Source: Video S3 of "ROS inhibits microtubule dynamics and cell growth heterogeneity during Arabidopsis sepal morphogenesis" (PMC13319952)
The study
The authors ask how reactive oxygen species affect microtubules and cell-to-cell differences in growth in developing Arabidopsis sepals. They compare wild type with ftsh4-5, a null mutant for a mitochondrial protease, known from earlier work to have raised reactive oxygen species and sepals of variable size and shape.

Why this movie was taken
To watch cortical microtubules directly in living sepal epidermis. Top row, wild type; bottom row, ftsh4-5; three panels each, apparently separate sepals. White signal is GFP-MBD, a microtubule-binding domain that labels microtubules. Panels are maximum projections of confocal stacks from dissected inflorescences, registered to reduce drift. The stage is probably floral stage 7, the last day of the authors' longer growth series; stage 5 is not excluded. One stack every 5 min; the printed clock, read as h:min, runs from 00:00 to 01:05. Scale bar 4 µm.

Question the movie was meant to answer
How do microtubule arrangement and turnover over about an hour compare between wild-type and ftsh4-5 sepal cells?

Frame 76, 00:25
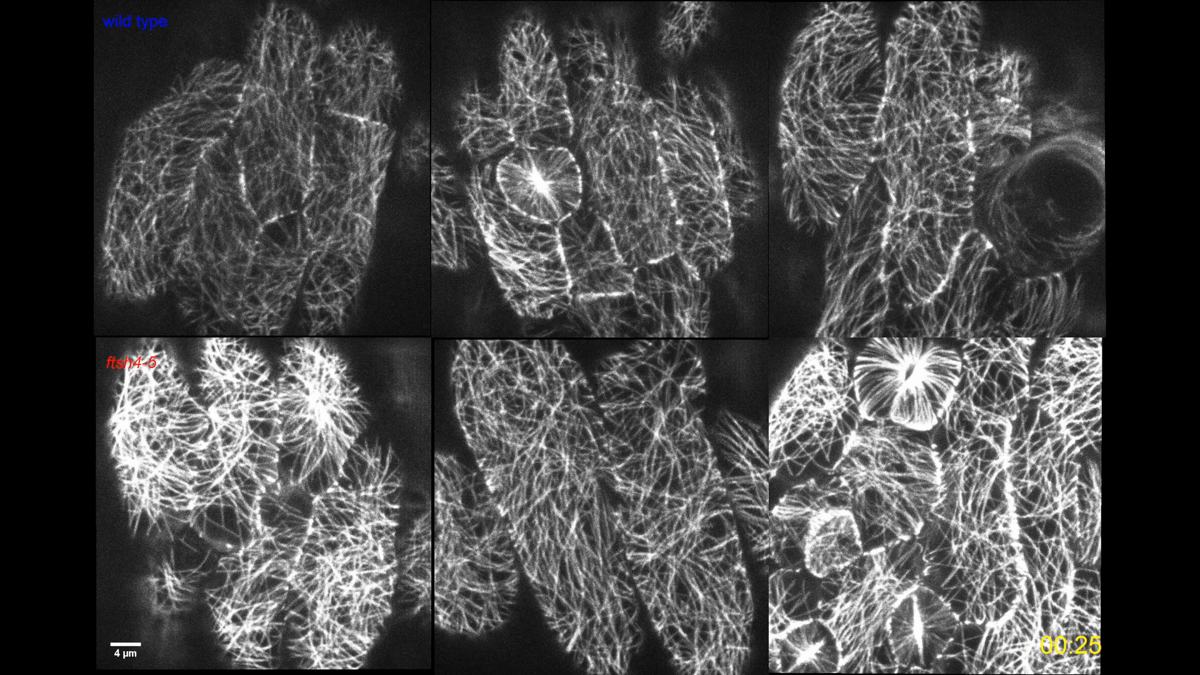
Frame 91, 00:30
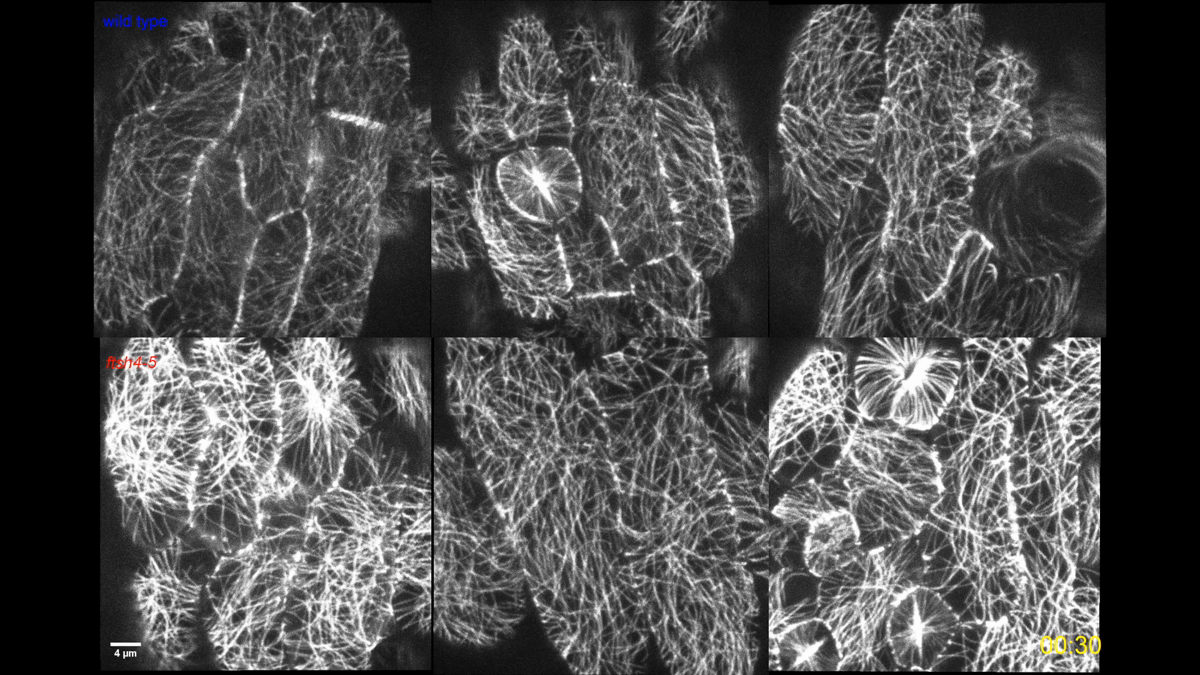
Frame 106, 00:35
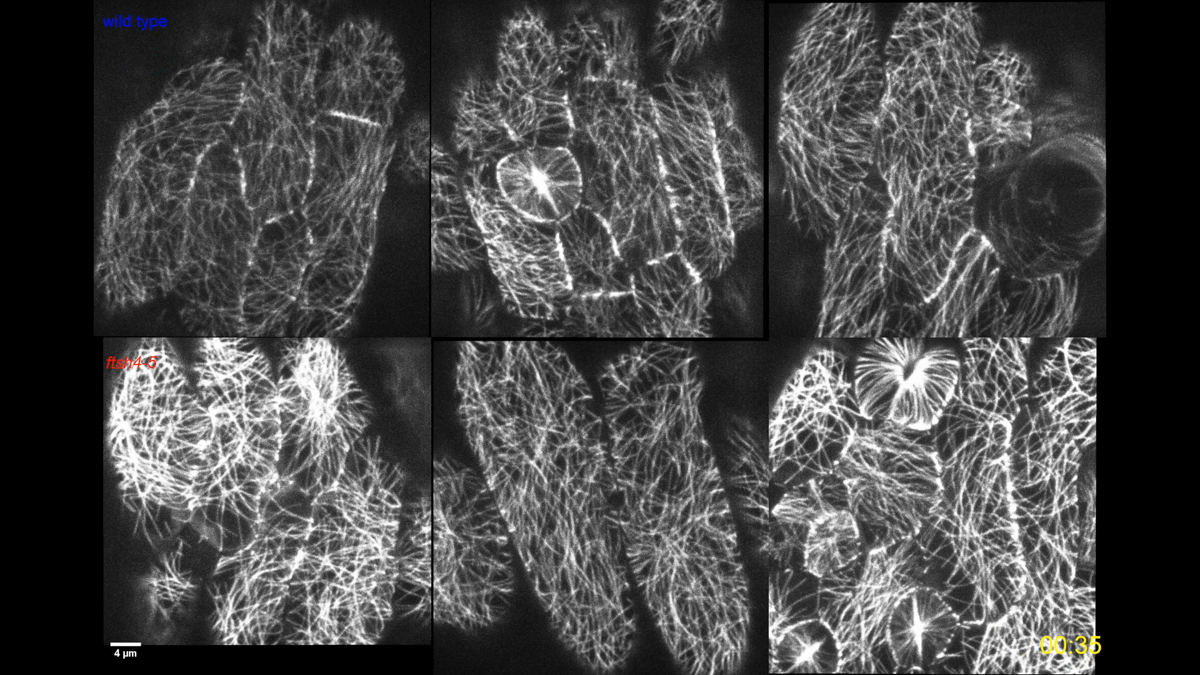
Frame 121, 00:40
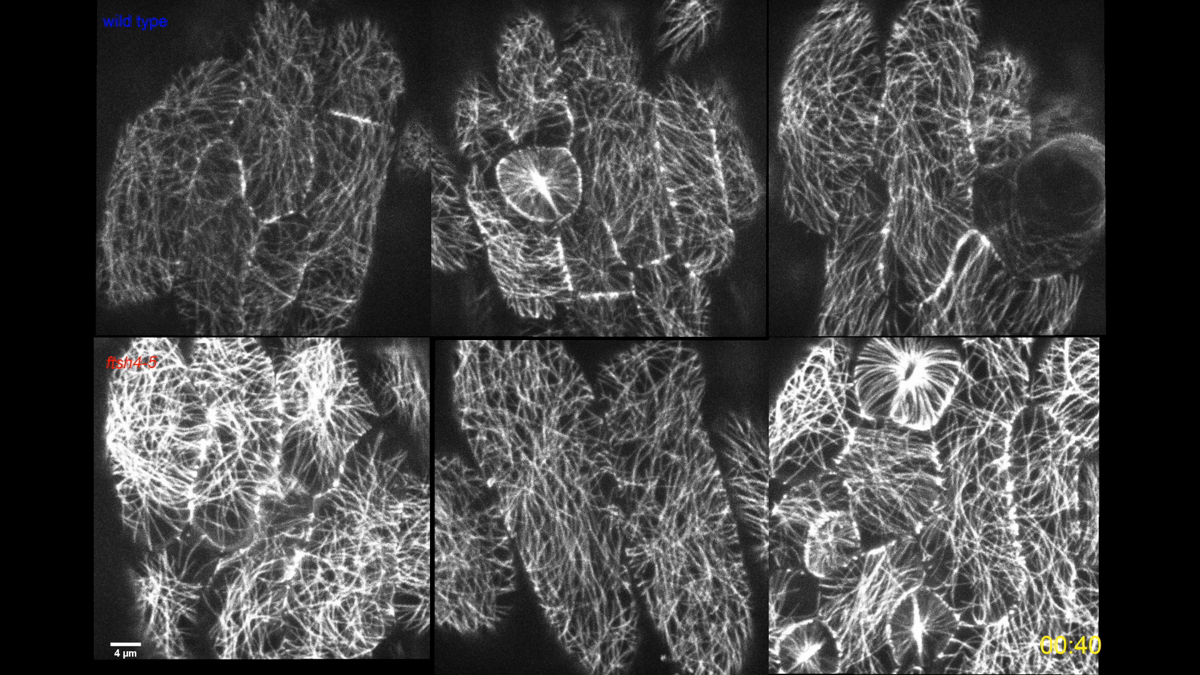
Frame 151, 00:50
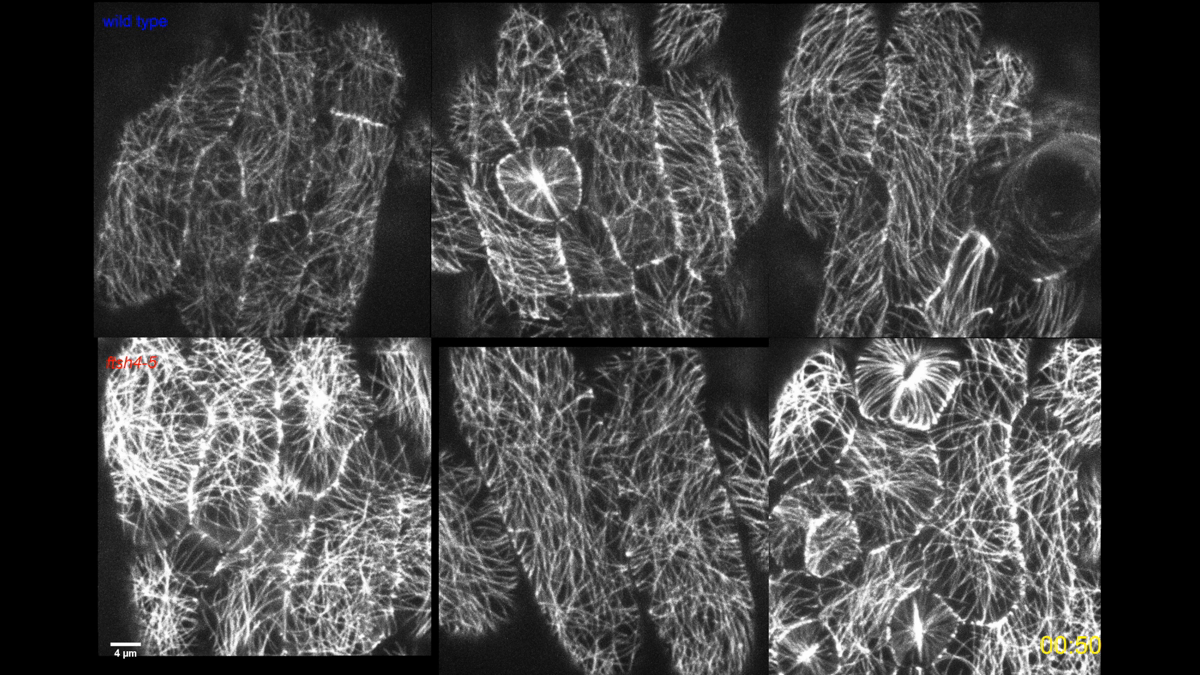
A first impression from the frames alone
Cells in three separate sepals of both genotypes gain microtubule order in the same part of the recording. Frames: crossed or mixed meshes become more parallel in the one-stoma wild type by 00:30, in the two long mutant cells by 00:35, and in the cell bordering the trichome at 00:40-00:50. The two bright ftsh4-5 sepals show no comparable gain. Separate sepals share only clock time since imaging began, so similar timing hints at a response to dissection, mounting or the imaging light, not only a developmental programme. Known: in Arabidopsis hypocotyls, blue light triggers reorientation toward lengthwise arrays within tens of minutes through phototropins and katanin severing, and GFP is usually excited with blue light. Inference: part of the remodelling may be a light or handling response, and the crossed mutant meshes may respond less. Few cells and shifting depth keep this tentative.

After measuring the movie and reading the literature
Microtubule order shifts, without one shared timing
Some young sepal cells do line up their microtubules within about an hour of filming, but others lose order or stay the same, and the gains are neither clearly timed together nor in one direction, so the movie gives no good evidence for a shared response to light or handling.

No unexposed sepal and no depth stack exist, so the cause cannot be tested here; what follows concerns what is seen.

Plant cells carry a sheet of microtubules under the outer wall that can be a mesh or a parallel array. The first reader saw cells in three sepals of both genotypes become more parallel in the same part of the recording and suggested imaging light or handling.

The gains exist. All seven named regions rise, five of them by 0.11-0.18 on a 0-1 scale, against 0.01-0.035 error from placing the region. Two are slight. The trichome neighbour is a dip and recovery: 0.35, 0.14, 0.53, then 0.29.

A shared event is not supported. Over all six sepals 12 of 23 regions rise, with no net change (p = 0.38), or 9 of 20 after joining split cells. The third wild-type sepal, left out by the reader, loses order. Across sepals the curves are uncorrelated, and random traces also step near the middle of so short a record. The stage 5 film shows four sepals up and five down.

Some results point the other way. Changes above 0.05 favour gains 10 to 4; tile averages drift up in five of six sepals, though p = 0.11; and the trichome neighbour tracks the second mutant sepal at 0.65-0.82. Those cells were picked because they rose, but a weak common drift is not excluded. In that mutant sepal three regions rise together, so the remodelling is not purely cell by cell; shared depth change could contribute.

Light fits poorly. The known response turns transverse arrays lengthwise in dark-grown hypocotyls. These plants grew in light and were dissected two days before, and the wild-type cells near the stoma order obliquely.

The likeliest account is ordinary ongoing remodelling that differs between sepals, plus attention to cells that gained. The paper reports fast turnover and brief crisscrossing at stage 5, and says cell-scale orientation did not change in 65 min. One mutant region ends on an axis 68-86 degrees from its start, which questions that sentence for 1 of 23 regions, but its starting order is within the range of a random mesh, so it is better called order gained along a new axis than a proven turn. Slow continual rotation is already described for light-grown hypocotyls. Figures 2, 3, 5, S2, S6 and S7 do not plot order over the hour. This is a modest case of a known behaviour, not evidence for a light or handling response.

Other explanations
(1) Blue-light response to the 488 nm laser, about 7%. For: 488 nm laser; upward tile drift in 5 of 6 sepals. Against: the known switch is transverse-to-longitudinal in dark-grown hypocotyls while these plants had 16 h light; WT2 orders obliquely; WT1 loses order; stage 5, for which Methods list the same laser setting, shows no common gain. Untestable here. (2) Mounting, immersion or settling, about 5%: untestable. Dissection, about 2%: done two days earlier. (3) Projection depth, about 12%: footprint v Q is -0.46 to +0.26 in the seven named regions, but 0.62 in WT3 upper centre and 0.82 in M3 far right; footprint is a crude proxy, and depth could move regions of one sepal together, as in M2. (4) Bleaching or saturation, about 4%: M2 mean falls 106 to 71; clipping changes nothing, but lower signal itself was not simulated.

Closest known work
Nearest, opened: PMC6651120; its introduction says light-grown hypocotyl arrays continually and slowly rotate through all orientations and can be split into domains. Same: ongoing remodelling. Different: hypocotyl, not sepal. Left as new: only that sepal arrays at stage 7 can gain or lose measurable order within an hour, with one ftsh4-5 sepal the strongest case. PMC13319952 (opened, source) and PMC12132203 (opened, preprint): fast turnover, no cell-scale orientation change. PMC10095967 (opened): blue-light reorientation in dark-grown hypocotyls through katanin; different light history and organ. PMC10756542 and PMC2435237 (abstract openings only): light response with SPIRAL2; mechanical stimulation of epidermis.

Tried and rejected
Synchrony across all sepals: not significant. Saturation hiding a gain: rejected. Step timing as evidence: rejected, random traces also step near the middle. Common lengthwise bias: not found in WT2. My earlier wording 'cell-autonomous' was dropped because M2 regions rise together. A 'whole-array turn of 78 degrees' in M2 right-upper was narrowed: the angle is robust to region placement (68-86 degrees) but its starting order, 0.22 (0.17-0.26), is at or below the 0.26 random limit, so a reliable starting direction is not established. Likewise tiles turning over 45 degrees (M2 11 of 39, WT 2 of 124, M1 and M3 0 of 49, stage 5 6 of 102) used a 0.2 cutoff inside the random range. Footprint is only a crude depth test.

